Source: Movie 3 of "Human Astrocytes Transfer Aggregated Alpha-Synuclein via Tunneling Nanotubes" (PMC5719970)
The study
The authors grow astrocytes derived from human embryonic stem cells, give them aggregated (oligomeric) alpha-synuclein, a protein linked to Parkinson's disease, and follow what happens to the protein and to the cells over the next days.

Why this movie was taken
It is part of the live imaging of cultures exposed to 0.5 µM Cy3-labelled alpha-synuclein oligomers for 24 h. It appears to belong to the recordings made after the oligomers were washed away. Red is Cy3, the label on the alpha-synuclein; grey appears to be transmitted light showing the cells. Single panel, an enlarged region of Movie 2. A yellow arrowhead added by the authors marks the place to watch in some frames. Recorded on a Nikon Biostation; the methods give one image every 5 or 10 min, but not which applies here. No clock or scale bar is visible in the two frames checked. The file has 301 frames but only about 24 distinct images, so many are repeats.

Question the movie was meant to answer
Does the position of the labelled alpha-synuclein change over time relative to the cells, and if so, where and how?

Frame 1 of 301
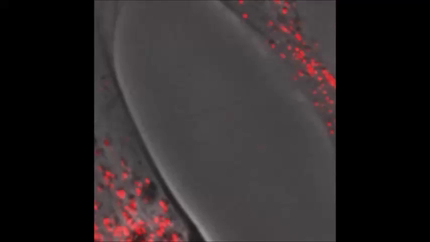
Two human astrocytes, or parts of them, face each other across bare substrate, and both already carry a load of alpha-synuclein from the 24 h exposure. Astrocytes normally clear extracellular protein by endocytosis, passing it through endosomes to lysosomes for degradation. Aggregated alpha-synuclein resists digestion, so it can linger in these compartments. In other cells, lysosomes carrying alpha-synuclein aggregates have been passed on along thin membrane bridges called tunnelling nanotubes (PMC8291706); secretion and direct contact are other routes. The movie tests whether the stored protein stays put, moves within its cell, or leaves it.

At this moment the Cy3-labelled protein is confined almost entirely to the cells. The gap between them is essentially free of label, which fits washed cultures holding internalised cargo, although one transmitted-light view cannot exclude oligomers stuck to the cell surface. The lower-left astrocyte holds coarse, crowded deposits in its thicker, granular cytoplasm, probably endosomes and lysosomes gathered toward the cell centre, some beside a dark, vacuole-like body. Its thin margin along the gap is nearly empty. The opposite cell carries smaller puncta, many lined up in the strip of cytoplasm between its margin and a smooth area that is probably its nucleus, so crowding as well as microtubule tracks could align them. A very faint thread may cross part of the gap, but no complete bridge joins the cells, and Cy3 alone cannot tell intact oligomers from partly degraded protein.

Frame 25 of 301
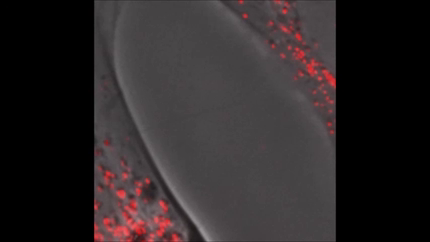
The astrocytes have not visibly changed: every resolvable alpha-synuclein deposit sits where it was, in both cells, and neither cell margin has moved. Vesicles carried by motors normally shift within seconds to minutes, so such complete stillness shows that the same recorded image is being held, and it cannot be read as arrested transport.

The faint, nearly straight thread is now clearer because compression has eased, not because it grew. It starts close to the lower-left astrocyte and crosses about half of the bare space, stopping short of the opposite cell. It could be a thin membrane process such as a tunnelling nanotube, or a retraction fibre left when cells pulled apart. Its attachment to either cell is not clear, and no distinct alpha-synuclein deposit lies on it, so there is no evidence of transfer yet.

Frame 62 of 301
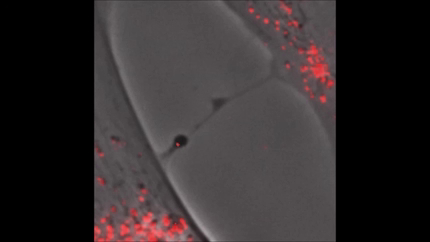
The two astrocytes are now joined by a thin, nearly continuous membrane bridge spanning a gap of about 23 µm, and one alpha-synuclein deposit sits on it. Both margins are drawn into cone-shaped bases where the bridge attaches, as expected if it is anchored at each end and under tension. It resembles a tunnelling nanotube, probably supported by actin, but open cytoplasmic continuity cannot be judged here. It may have developed from the earlier faint thread, although its course is different.

Near the lower-left cell, the bridge swells into a dense, round bulge about 2.7 µm across holding a small Cy3 punctum; a second, angular swelling farther along has none. Nanotubes bulge in this way where an enclosed organelle is wider than the tube (PMC6334941), so this may be a vesicle in transit, although a single image shows no movement. Its nearness suggests that the lower-left astrocyte is the donor, but its entry was not captured. That cell's dark, vacuole-like body has left its earlier place, but a similar body now lies deeper beside the margin, so it need not be the source of the bulge. Deposits have also rearranged within both cells, so intracellular transport continues.

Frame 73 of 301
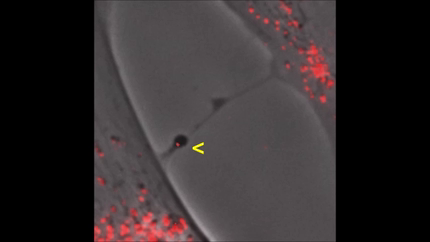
The bridge, its bulge and the alpha-synuclein deposits in both astrocytes have not visibly changed. The same recorded image is being held while the authors' arrowhead points out the bulge, so this stillness does not show that the cargo has stalled.

The held view does refine the reading of the bulge. The Cy3 punctum fills only a small part of it, on the side facing the lower-left astrocyte, so most of the swelling is unlabelled material, perhaps cytoplasm or other organelles travelling with the alpha-synuclein compartment. The bridge is also thicker between that astrocyte and the bulge than just beyond it, where the thread almost fades out. This would fit cytoplasm being drawn out from the lower-left cell. No movement along the bridge has been seen yet.

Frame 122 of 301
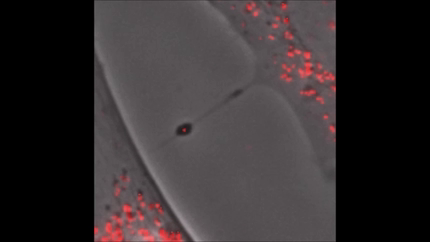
The bulge carrying alpha-synuclein is moving along the bridge, away from the lower-left astrocyte and toward the opposite one. It was about one sixth of the way across and is now about one third, while the gap has hardly changed. The field has shifted, but a faint speck of label in the gap allows for that. This supports "in transit", and fits the lower-left astrocyte as donor.

The unlabelled swelling has travelled the same way, somewhat farther, and now lies close to the opposite cell. Shared direction suggests membrane and cytoplasm drawn along together, whereas their unequal distances fit separate, motor-driven carriers or a stretching bridge; these frames cannot decide. The bulge has become spindle-shaped, with the Cy3 punctum near its centre, and the bridge is straighter, probably under more tension. Behind it, the thick segment and cone-shaped base have dwindled to a very faint thread, so attachment to the donor is now uncertain. No delivery has occurred yet.

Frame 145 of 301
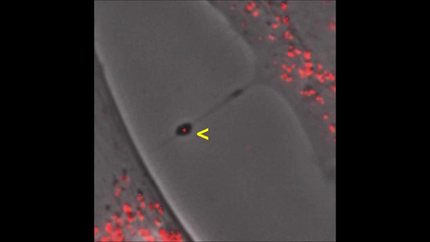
The astrocytes, the bridge and the alpha-synuclein-bearing bulge have not visibly changed. Every deposit in both cells keeps its place, so this is apparently the same recorded image held while the authors' arrowhead marks the bulge. It does not show that the cargo has paused, and it adds nothing about transport speed.

The held view does show how unequal the two ends of the bridge are. The opposite astrocyte still extends a broad cone of cytoplasm into it, whereas the thread behind the bulge fades near the lower-left cell's smooth margin, where the bright edge halo could hide a thin attachment. If that end has detached or is giving way, the opposite cell could be reeling in the bridge with its contents, rather than motors carrying a vesicle along a stable tube. Either route could bring the alpha-synuclein to that cell, but it has not arrived.

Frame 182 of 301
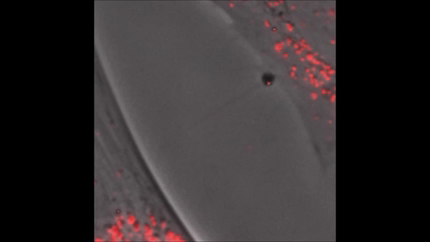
The bulge carrying alpha-synuclein has crossed the rest of the gap and now sits at the opposite astrocyte's margin, with its small Cy3 punctum still inside. The reference speck in the gap has barely moved, so this is a real displacement of about 16 µm, away from the presumed donor. The bulge has rounded up from a spindle, as membrane would if tension along the bridge had fallen, and the punctum now lies at its edge.

The receiving cell's broad cone has flattened into its margin, so that cell may be pulling the bridge in. The margin drew back only about 2 µm, however, so the cone's retreat cannot by itself have carried the cargo across: either the bridge was also taken up into the cell, or the bulge slid along it, with or without motors. A faint, straight thread still trails into the gap, so the bridge has not wholly recoiled, but its donor attachment cannot be seen. The unlabelled swelling ahead is gone, having probably entered the cell or merged with the bulge.

Arrival is not yet uptake: the bulge remains distinct from the cytoplasm, and membrane fusion or internalisation cannot be seen here.

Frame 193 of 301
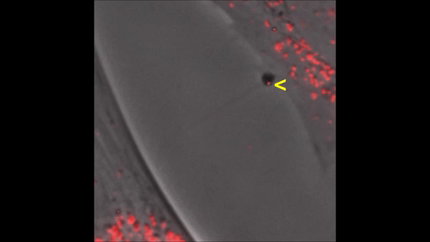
The receiving astrocyte and the alpha-synuclein-bearing bulge at its margin have not visibly changed. Every deposit in both cells keeps its place, so the same recorded image is apparently being held while the authors' arrowhead marks the arrival. This does not show that uptake has stalled.

The held view does qualify my earlier suggestion that tension had fallen. The receiving cell's margin still comes to a shallow point at the bulge, and the trailing thread leaves it in a straight line before fading partway across the gap. Some pull may therefore remain, probably through attachment to the donor or to the substrate.

The Cy3 punctum is still set apart from the receiving cell's own deposits by a strip of nearly label-free peripheral cytoplasm. It has therefore not joined the endosomes and lysosomes that probably hold those deposits. The bulge could be continuous with the cell's cytoplasm or merely resting against its surface, and this view cannot separate the two.

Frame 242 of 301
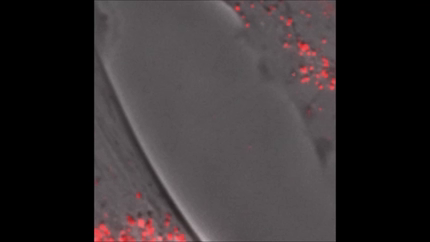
The receiving astrocyte has probably taken in the alpha-synuclein-bearing bulge, or merged with it. The dense round body has gone from its margin, leaving only a faint, smooth shadow just inside the edge with no clear Cy3. In the gap, a barely visible trace of the straight thread still follows its earlier course, so what is left of the bridge has thinned or lost material but has apparently not recoiled. This would fit a remnant still attached to the substrate or the donor.

If the bulge's membrane was continuous with the cell, its cytoplasm could simply have flowed in and flattened, releasing the vesicle; otherwise the cell may have engulfed it. The Cy3 punctum cannot be followed. A small punctum now lies about 4 µm deeper in the peripheral cytoplasm and is as small as the one in the bulge, which makes it a candidate for the cargo. Brighter resident deposits lay at about that place before, however, and deposits have rearranged in both astrocytes, so it could be one of the cell's own. Detachment into the medium or loss of focus also remains possible, so the entry itself was not seen.

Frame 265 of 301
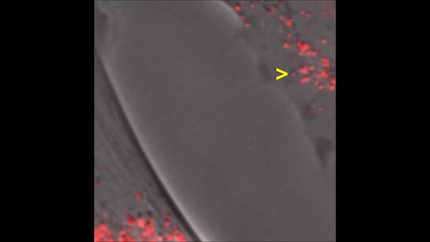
The two astrocytes have not visibly changed: every alpha-synuclein deposit keeps its place, so the same recorded image is being held, and the stillness says nothing about arrested transport. The authors' arrowhead now singles out the small, dim Cy3 punctum inside the receiving cell, the candidate for the cargo.

If their identification is right, the punctum has left the bulge and crossed the nearly label-free peripheral cytoplasm to the edge of the cell's own deposits. Dynein usually carries endocytic vesicles inward along microtubules, so that is a probable route. The faint shadow at the margin, without clear Cy3, could then be what remains of the bulge. The punctum is still separate from its larger neighbours, so fusion with the endosomes or lysosomes they probably represent is not shown. Its small size fits the bulge's punctum, but it is dimmer, and its crossing was not captured, so a resident deposit in the same place remains possible.

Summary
Astrocytes internalise extracellular aggregates and normally send them to lysosomes. Here two astrocytes hold Cy3-labelled alpha-synuclein, probably in endosomes and lysosomes, and one small portion appears to pass between them. At frame 1 the gap holds almost no label and only a very faint, incomplete thread. By frame 62 a thin membrane bridge resembling a tunnelling nanotube joins the cells across about 23 µm, with a Cy3 punctum in a dense bulge near the lower-left astrocyte, the probable donor. By frame 122 the bulge is about one third of the way across, and by frame 182 it has reached the opposite cell's margin, whose cone-shaped extension has flattened. By frame 242 the bulge is gone and only a trace of thread remains, and at frame 265 the authors mark a small punctum inside the receiving cell. Meanwhile both cells keep rearranging their own deposits. The movie holds only five distinct images, each shown for about 60 frames, so frame numbers cannot give speeds. If the five are consecutive, the sequence covers about 20 or 40 min, but the authors may have skipped images.

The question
Yes, the labelled alpha-synuclein changes position relative to the cells, and the movie answers the question partly. Its movement along the bridge is clear: against a faint stationary speck in the gap, the Cy3-bearing bulge moves about 5 µm between the images at frames 62 and 122, and a further 16 µm to the opposite margin by frame 182. Its origin in the lower-left cell is inferred, because its exit was not captured. Uptake is probable but not shown, because the punctum cannot be followed between frames 193 and 242. The one marked at frame 265 is as small as the bulge's punctum, but it could be a resident deposit. Open-ended continuity, intact oligomers and any effect on the receiver remain untested.

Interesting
The Cy3 punctum fills only a small part of the bulge, and an unlabelled swelling travels ahead of it. The astrocytes may therefore share cytoplasm or organelles, with alpha-synuclein as one passenger. I am confident of the unlabelled volume, not its identity. Donor cells with labelled lysosomes, mitochondria or cytosol, mixed with differently labelled receivers, would test this.

The receiving cell's cone flattens as the bulge arrives, but its margin draws back only about 2 µm while the bulge travels about 16 µm, and a straight thread persists behind it. The cargo may have slid along a tethered bridge, or the receiver may have taken the bridge in; retreat of the cone alone is not enough. Confidence is moderate for the distances and low for the mechanism. Faster imaging of actin and membrane, with acute inhibition of myosin motors, could separate these.

The receiving astrocyte is already loaded with alpha-synuclein before the bridge forms. In microglia, overloaded cells pass alpha-synuclein to naive neighbours that degrade it (PMC8527836); here the exchange seems to be between two loaded cells, so it may not relieve either. I am confident of the load, not of its consequence. Loading the two cells with differently labelled oligomers and following both would show whether exchange is net or two-way.

